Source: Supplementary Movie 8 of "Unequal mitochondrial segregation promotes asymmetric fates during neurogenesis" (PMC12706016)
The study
The authors film dividing neural progenitors in the chick embryonic neural tube, measure how mitochondria are shared between sister cells, and track what each sister becomes. A ligand-controlled system (CatchFire) can tether mitochondria to a kinesin during mitosis.

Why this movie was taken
It illustrates fate assignment by live tracking followed by immunostaining. Cells of an E2.25 neuroepithelium, cultured and viewed en face, carry membrane GFP and nuclear H2B-GFP (the grey signal), CatchFire components and a mitochondrial reporter (mito-Cherry, apparently not displayed). Whether this sample received ligand is not stated in the text available. Live images are single focal planes, every 3 min for 1 h, then every 15 min for 2.5 h; time and depth (µm) are printed. Cyan dot: sister A; magenta dot: sister B. Panels fill in gradually: the two left columns are live; the next shows the same cells recovered after fixation; the right shows pRb staining (magenta), positive in cycling progenitors and negative in neurons. Asterisks: neighbouring cells used to match live and fixed images. No scale bar visible.

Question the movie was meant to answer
Where does each sister cell go after division, and is each pRb-positive or pRb-negative at the end?

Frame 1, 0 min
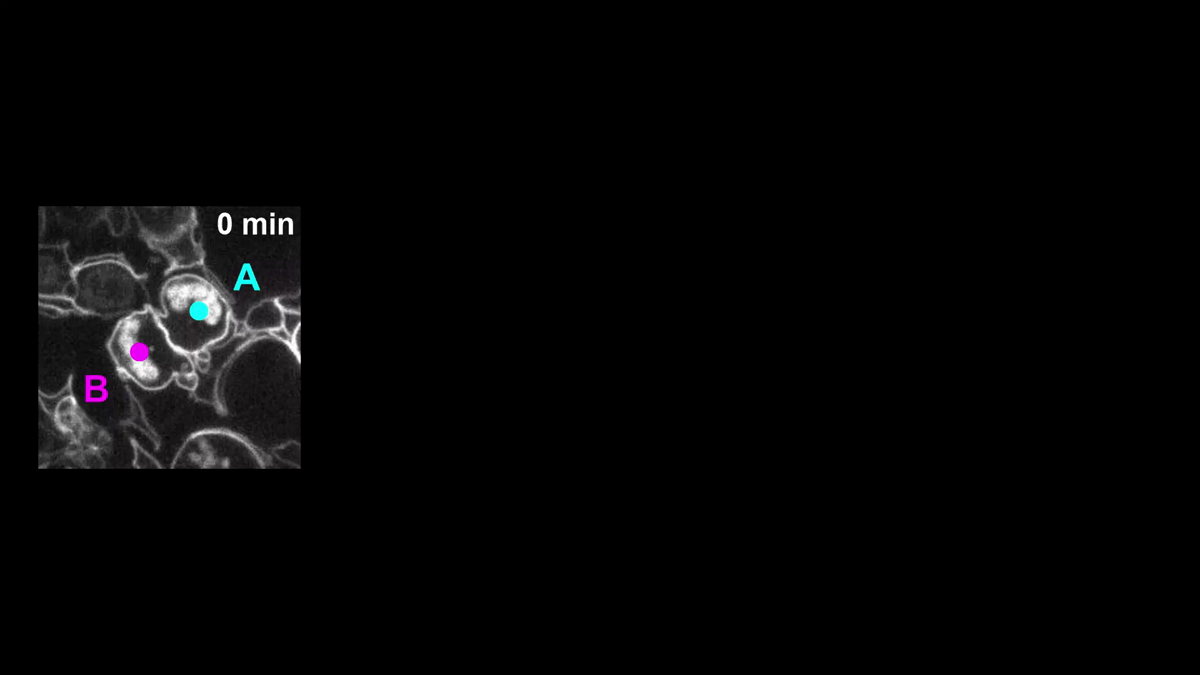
A neural progenitor has just split its chromosomes and is finishing division, probably in telophase. H2B-GFP marks two compact, crescent-shaped chromatin masses pushed toward the far sides of sisters A and B, while membrane GFP outlines two rounded cell bodies pressed together with membrane between them. The single plane cannot show whether abscission is complete, and an intercellular bridge may persist. Both sisters appear in one en face plane, so the division axis lies largely within the plane of the epithelium.

The neuroepithelium is a pseudostratified sheet in which elongated progenitors span from the apical (ventricular) surface to the basal side. They are known to round up and divide apically, after which daughter nuclei move basally. Each daughter may re-enter the cycle or leave it as a neuron. Electroporated cells are mosaic here, so the dark spaces between outlined neighbours probably hold unlabelled cells rather than gaps.

The wider study asks whether the mitochondrial share each sister inherits relates to its fate. The reporter is not displayed, so inheritance cannot be judged here, and nothing yet distinguishes the sisters' fates. Tracking must keep their identities straight until pRb, the phosphorylated retinoblastoma protein of cycling cells, can be read after fixation.

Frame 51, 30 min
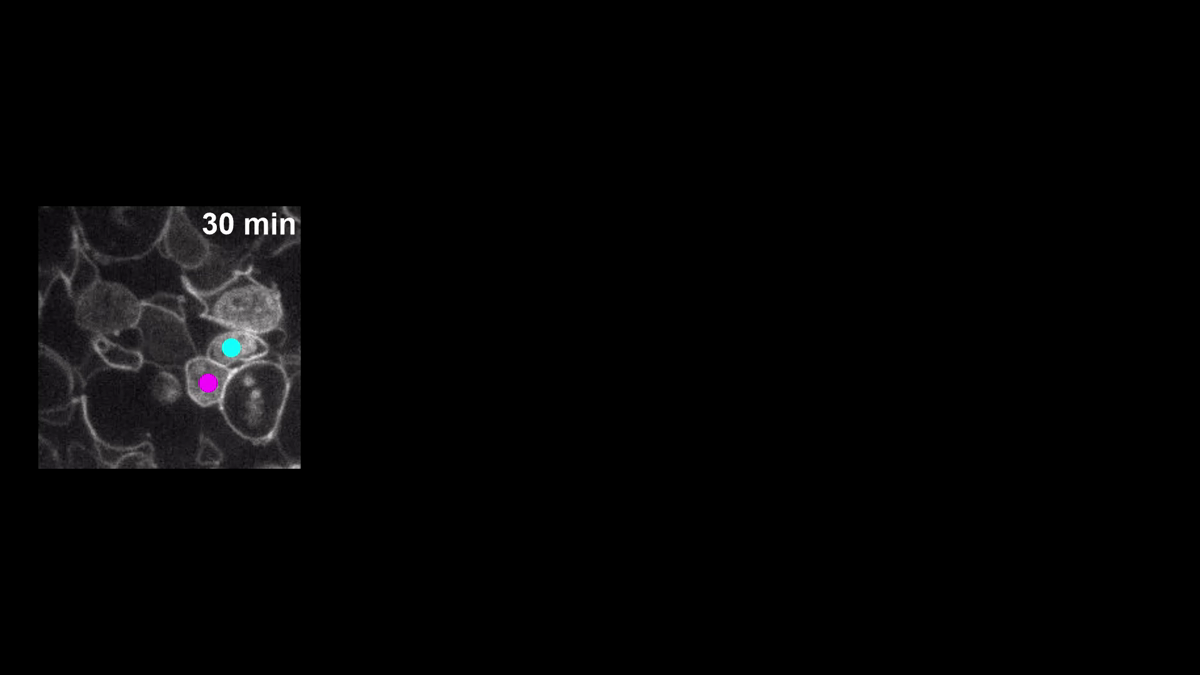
Both sisters leave mitosis and rebuild interphase nuclei, most of the change coming in the first 9 to 15 min. The H2B-GFP crescents, still clear in A at 3 min, spread into dimmer, more even nuclei by 9 to 15 min. This fits chromatin decondensing as nuclear envelopes re-form, although the envelope is unlabelled and depth or bleaching may add to the dimming.

The sisters also lose their mitotic roundness: membrane GFP now outlines small, angular profiles packed against neighbours. They are probably re-elongating along the apicobasal axis, so one plane cuts a narrower slice of each. Basal movement of their nuclei is expected, but no depth is printed yet to confirm it.

A and B stay in contact, which helps tracking but does not predict fate. Beside them, a neighbour swells and rounds while its H2B-GFP gathers into central clumps, so it is probably entering mitosis.

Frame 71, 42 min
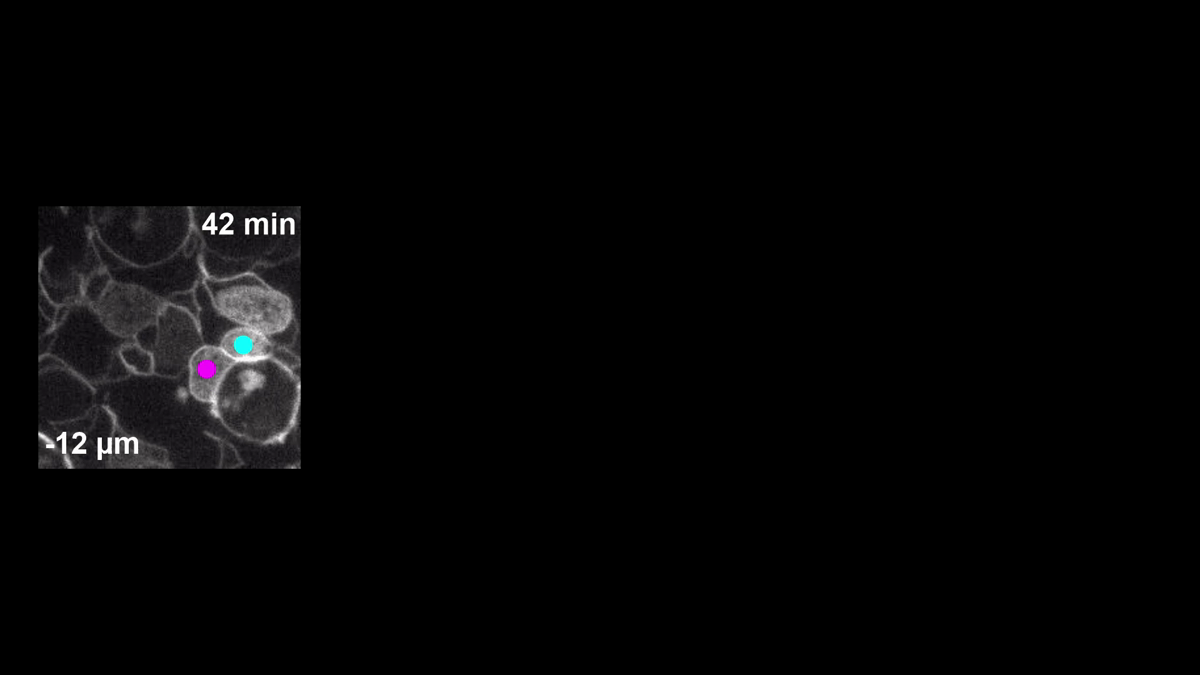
Sisters A and B stay in interphase and keep their shared contact while the mitotic neighbour reshapes the space around them. That cell swells and rounds through 36 to 42 min, probably through cortical tension and osmotic swelling, as is known for mitotic rounding. B lengthens along its flank and A flattens between it and an interphase neighbour, so their present shapes probably reflect crowding as much as elongation.

The neighbour's H2B-GFP clumps scatter at 36 min and form one main mass with a fainter one by 42 min. This strengthens the case for mitosis: condensed chromosomes are moving, probably in prometaphase, though one plane samples only some of them.

The −12 µm depth now printed fits basal nuclear movement, but its zero point is not stated, and the surrounding cells hardly changed from 39 min, so it does not mark a sudden drop. Both sisters still share a plane with the mitotic cell, and nothing yet separates their fates.

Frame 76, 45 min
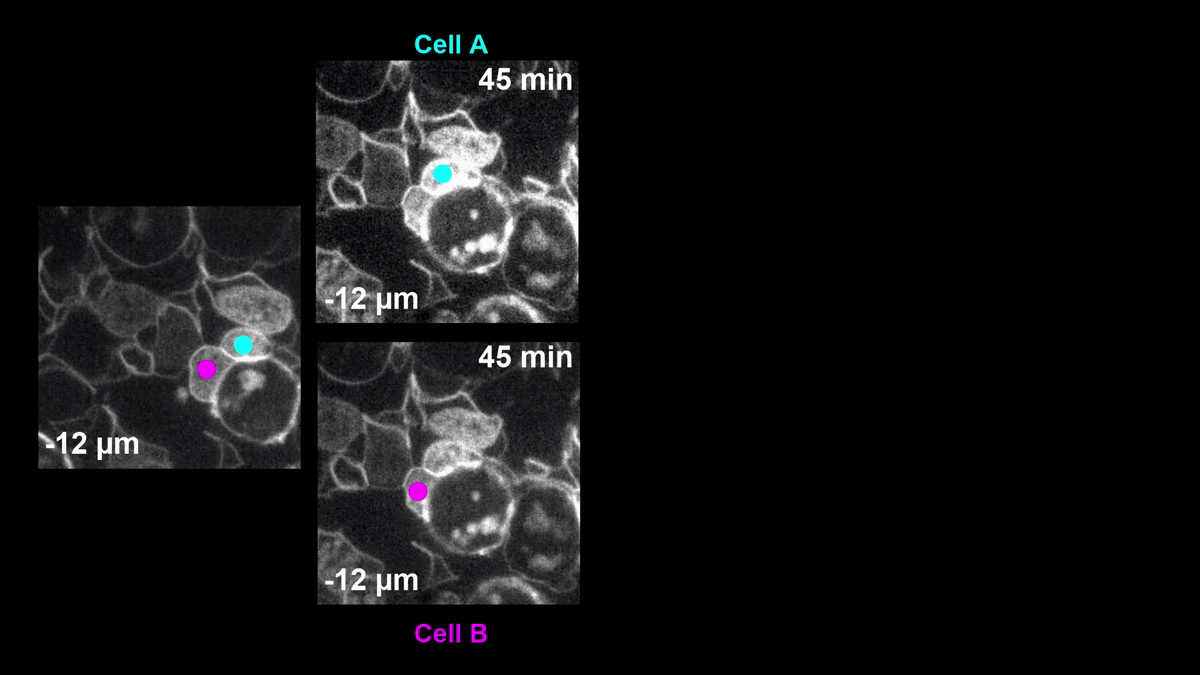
Sisters A and B remain side by side in interphase at the same depth, −12 µm. The two live views that now follow them separately show the same plane, with A's view rendered about 1.5 times brighter, so that gain is a display setting. Within either view, though, A's profile is clearly brighter than B's, as it already was at 42 min. A's nucleus may be more compact, or B may be cut nearer its edge. B's profile shrinks to a narrow wedge against the mitotic cell, while A keeps a fuller oval. B may be thinning or starting to leave this plane, but one 3 min step cannot separate that from squeezing by its neighbour.

In that neighbour, the main H2B-GFP mass seen at 42 min gives way to a row of clumps near the opposite side and one isolated spot. Such rapid rearrangement supports prometaphase, with microtubules probably still gathering chromosomes; the spot may be one not yet aligned. Beside it, a second large round cell, brought into view by the shifted field, holds two separate chromatin masses. It is probably also mitotic, perhaps in anaphase, although one plane cannot confirm segregation.

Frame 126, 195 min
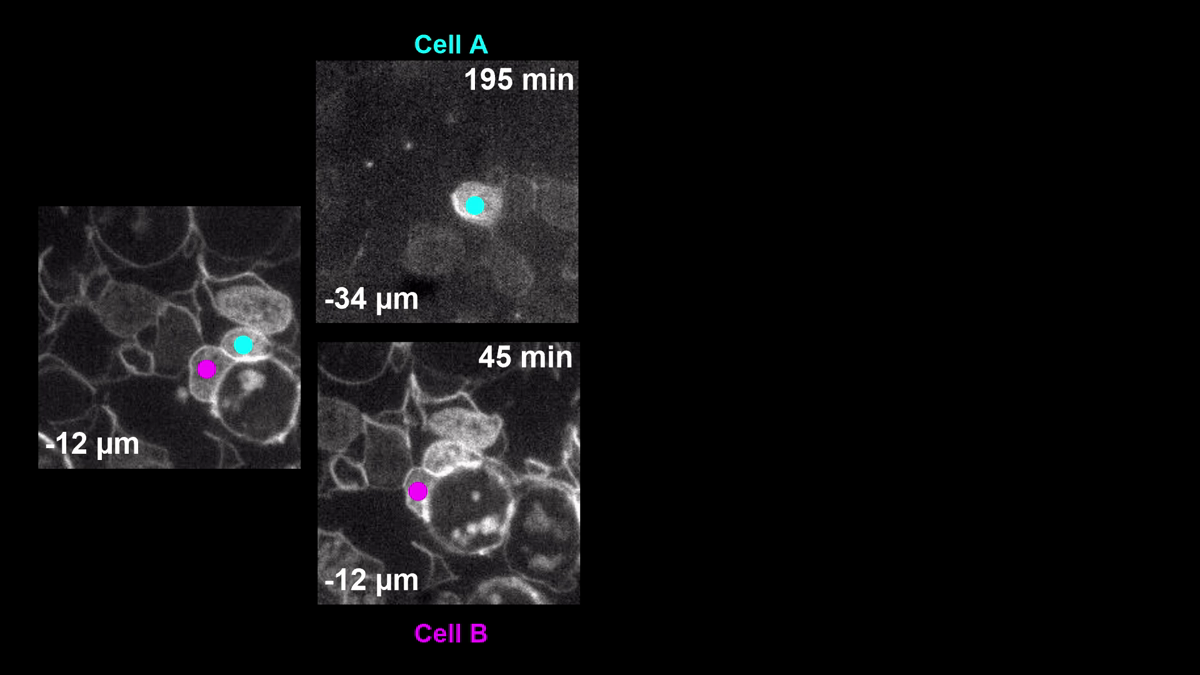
Sister A's nucleus travels basally, the movement expected after an apical division. Its tracked H2B-GFP and membrane GFP profile goes from −12 to −34 µm, assuming more negative means more basal. Progress looks uneven: −18 µm by 75 min, still only −16 to −18 µm through 105 min, −24 µm by 120 min, a stay there through 165 min, then another 10 µm. Sparse sampling, plane choice and tissue drift could exaggerate these steps.

A stays a compact interphase cell with no sign of chromosome condensation. The dimmer cell pressed against it from 45 through 105 min keeps B's place and is most likely B, but it is absent beside A at −24 µm from 120 min, so their nuclei have probably separated in depth within one 15 min interval. On A's other side, a labelled neighbour gathers its H2B-GFP into clumps between 75 and 105 min, probably entering prophase. B's own view stays at 45 min, so the sisters cannot yet be compared.

In other neuroepithelia, crowding by apical mitoses and cytoskeletal forces help move nuclei basally; in zebrafish retina, such movement outside the premitotic phase is largely stochastic and actomyosin-driven (PMC2791877), which would suit A's uneven progress. Both G1 progenitors and newborn neurons make this journey, so A's depth does not reveal its fate.

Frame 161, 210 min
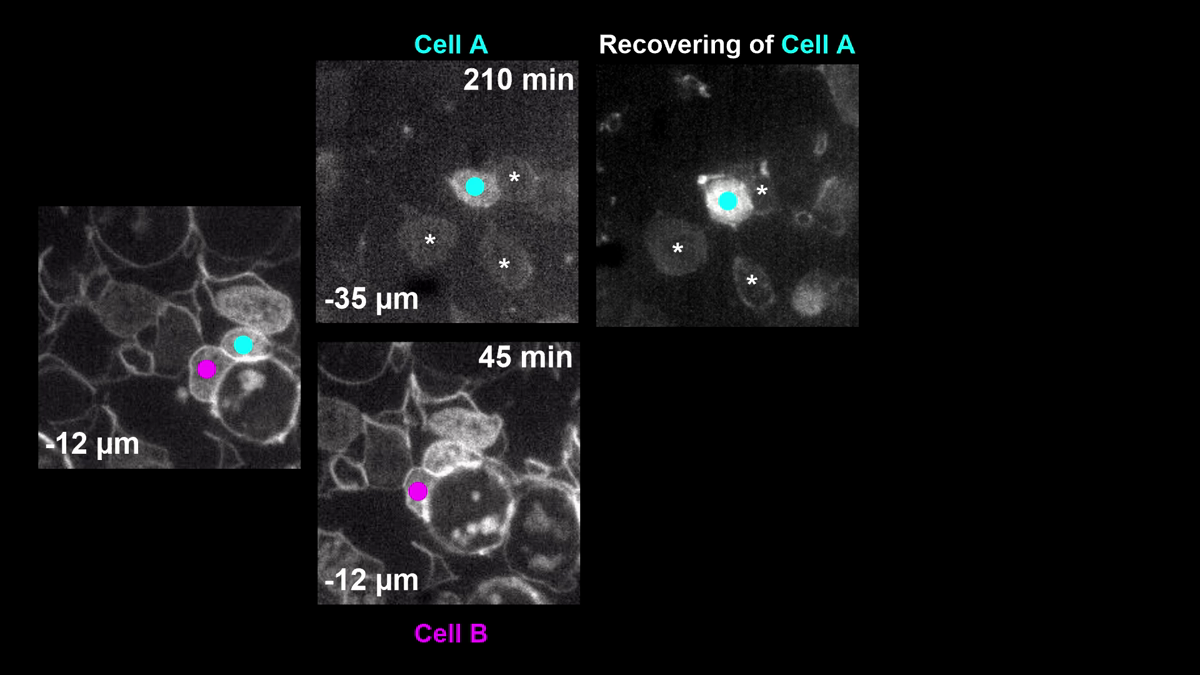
Sister A's nucleus has nearly stopped moving basally: its tracked profile deepens only from −34 to −35 µm in the last 15 min, no more than choosing a slightly different plane could produce. This may be a pause or the end of its basal trip. Its dimmer live signal probably reflects depth and plane rather than loss of H2B-GFP, because A is again much brighter than its neighbours after fixation.

The tissue kept enough of its local order for A to be found again. The same three neighbours surround it, one touching and two farther off, though they are slightly shifted and reshaped, as further culture, fixation or a different plane could cause. A remains a compact cell without mitotic figures. A short, bright membrane spur beside it could be A's own process or a neighbour's, so it is not evidence of neuronal differentiation.

Identity is now well supported, but fate is not: pRb is not yet shown, and B's track still rests at 45 min.

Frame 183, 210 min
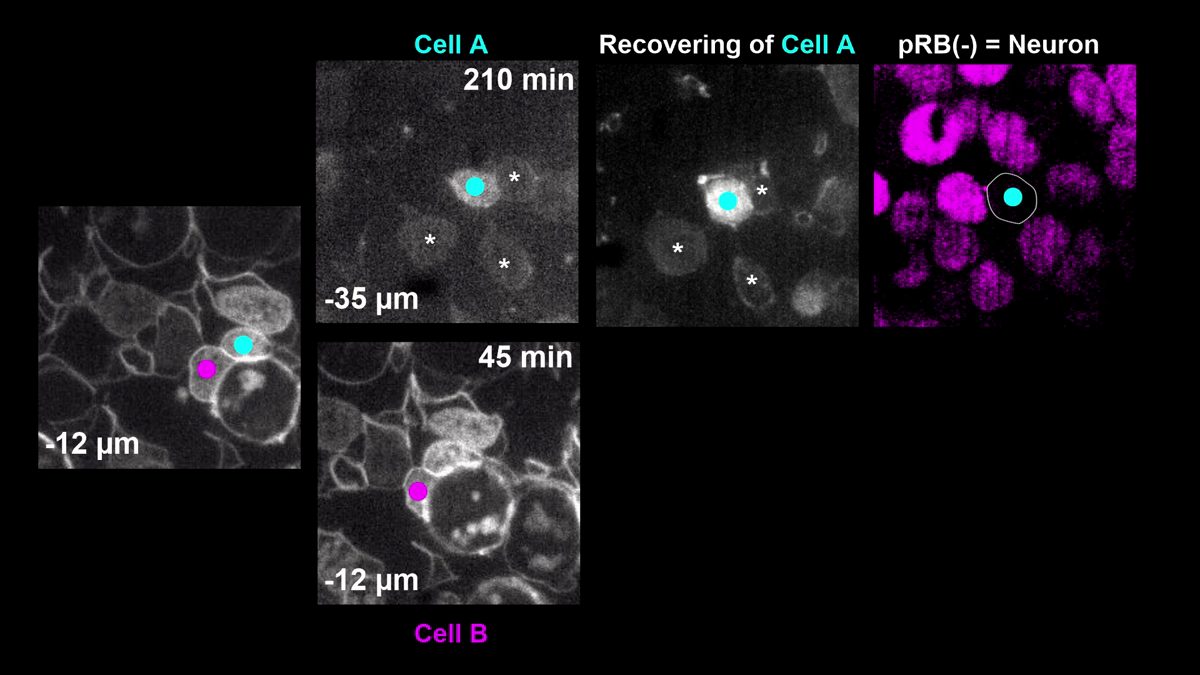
Sister A lacks detectable pRb after fixation, so it is assigned as a neuron. Its outlined profile is empty of stain, although H2B-GFP shows a bright nucleus there. Surrounding nuclei in the same field are positive, including a strongly stained one right beside it, which argues against failed staining or poor antibody access at this depth. Their uneven pRb levels probably reflect different cell-cycle phases, though nuclear position in the plane also matters.

In cycling cells, cyclin-dependent kinases phosphorylate Rb, releasing E2F factors that drive S-phase genes. A has probably not engaged these kinases, as expected of a cell leaving the cycle. An early-G1 progenitor can also be pRb-negative, however, so the call depends on enough time having passed since division; the fixation time is not printed, and no neuronal marker is shown.

B's fate remains unknown, so this division cannot yet be called symmetric or asymmetric.

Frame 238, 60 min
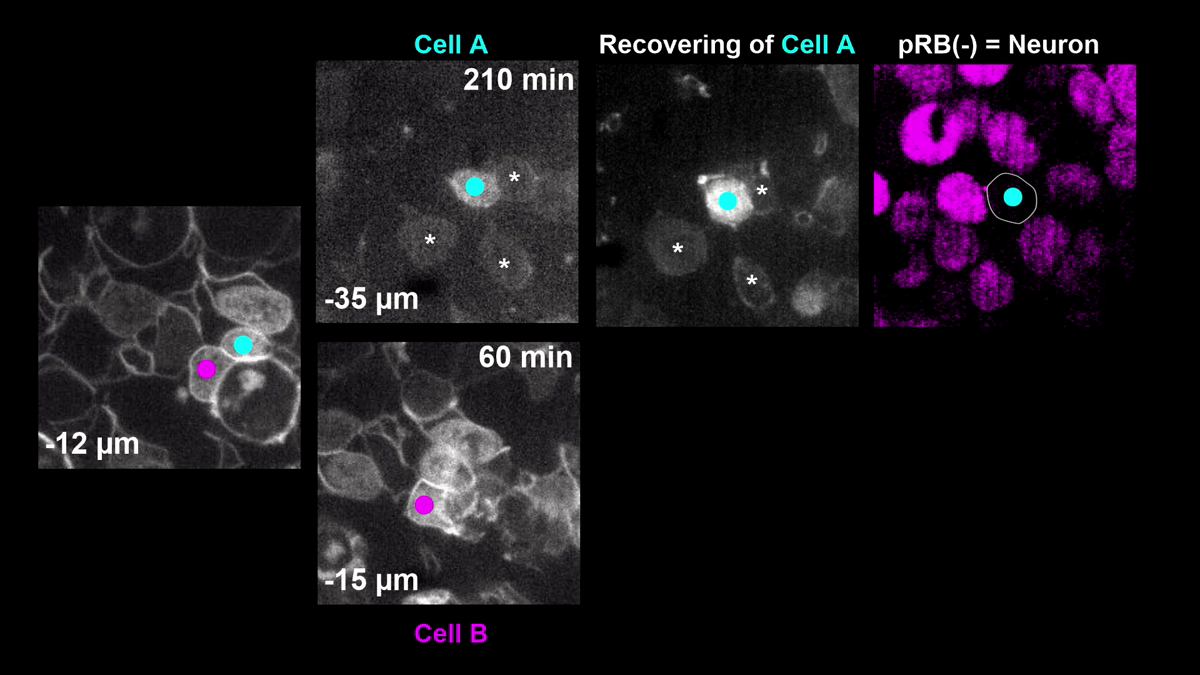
Sister B, now followed from 45 min on, starts the same basal journey as A: its tracked profile goes from −12 to −15 µm by 60 min, in the very plane where A was found at that time. The narrow wedge seen at 45 min becomes a broader, angular profile with diffuse H2B-GFP, so B was not simply shrinking. Its nucleus has probably slipped below the mitotic cell's widest part, where there is more room, although a 3 µm change of plane alone could reveal a fuller slice. B remains in interphase and still touches the bright oval cell that A's own track identifies as A, so the sisters' nuclei leave the apical zone together at first.

The two large round cells beside them give way to patchy, crumpled membrane without clear chromosomes. The deeper plane may be grazing their basal undersides, or they may have progressed through division; completed mitosis cannot be confirmed here.

A's pRb-negative result stands, while B's fate remains open.

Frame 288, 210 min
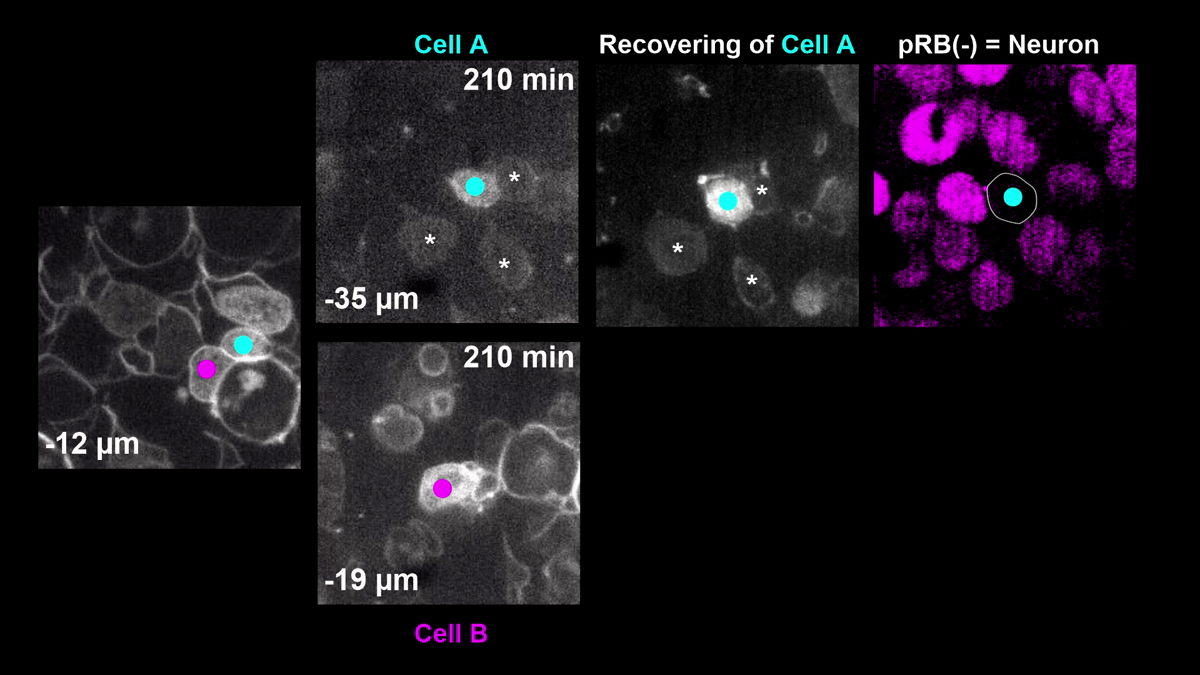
Sister B's nucleus stays near the apical mitotic zone while A's moves much deeper, so the sisters diverge: B ends at −19 µm, A at −35 µm. B reaches −18 µm by 75 min, reads −16 to −18 µm through 150 min, sinks to −22 and −23 µm at 180 and 195 min, then reads −19 µm. The last shifts could be plane choice or tissue drift, but drift moves both sisters alike, so the gap between them is more secure: none through 105 min, 8 µm at 120 min, 5 µm at 165 min and 16 µm at 210 min. The earlier suggestion that B shares A's journey holds only for the first 105 min.

A, still touching B in a shared plane at 105 min, is gone from B's plane by 120 min, leaving only a bright membrane profile that may be its process. B remains an interphase cell. A nearby neighbour shows clumped H2B-GFP at 105 min and is fully rounded at 120 min, so it probably enters mitosis; other round cells with condensed chromatin share B's plane at 135 and 165 min.

B may lack the drive or space to move farther, or simply be delayed. Progenitor nuclei also migrate basally in G1, so its shallow position suggests a difference from A but cannot assign fate; B's pRb is not yet shown.

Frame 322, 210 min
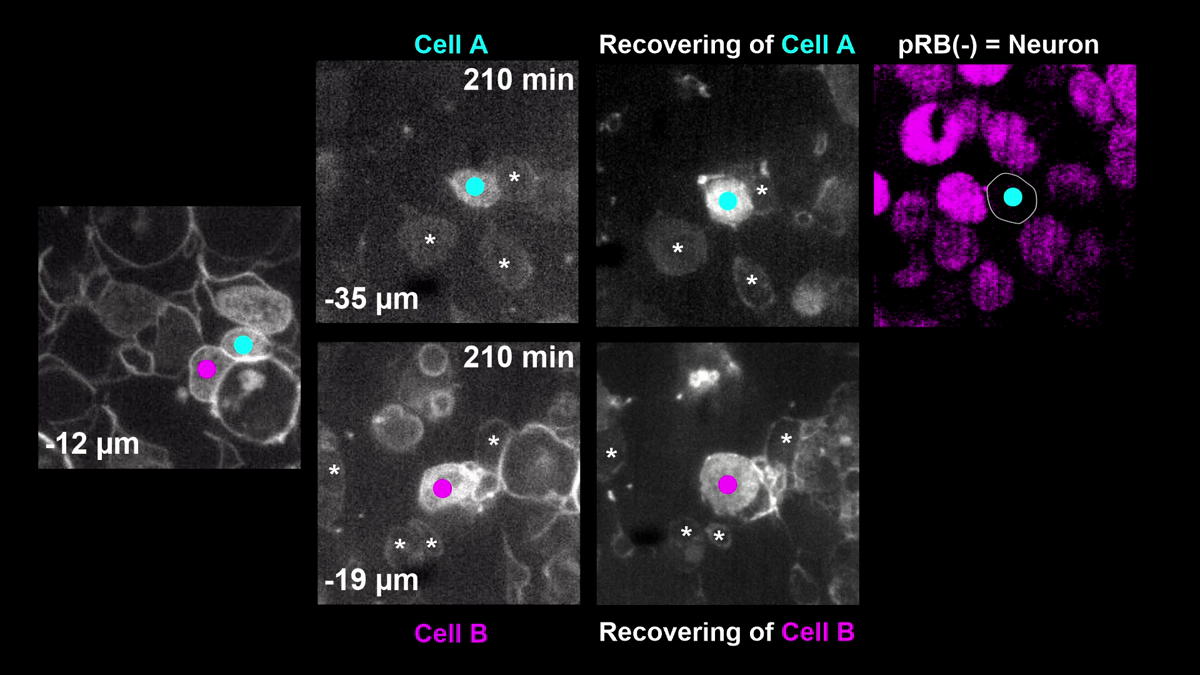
Sister B is found again after fixation, still an interphase cell, so its identity can now be carried into the pRb readout. Four marked neighbours keep roughly the same arrangement around B in the live and fixed tissue, and the cluster of small membrane loops still sits against its flank. That persistence supports the match, although the loops could be B's own processes or those of its neighbours.

B's profile changes from a live oval to a fuller, rounder shape filled with mottled, uncondensed H2B-GFP. Its nucleus may have grown, as happens when a progenitor advances through the cycle, but a different plane or fixation could also explain this, so size does not indicate fate. The large, smooth-edged cell beyond the loops is replaced by patchy, less defined membrane. It may have changed shape or divided before fixation, or be cut at another level.

A remains pRb-negative; B's pRb is still not shown, so the division's symmetry is undecided.

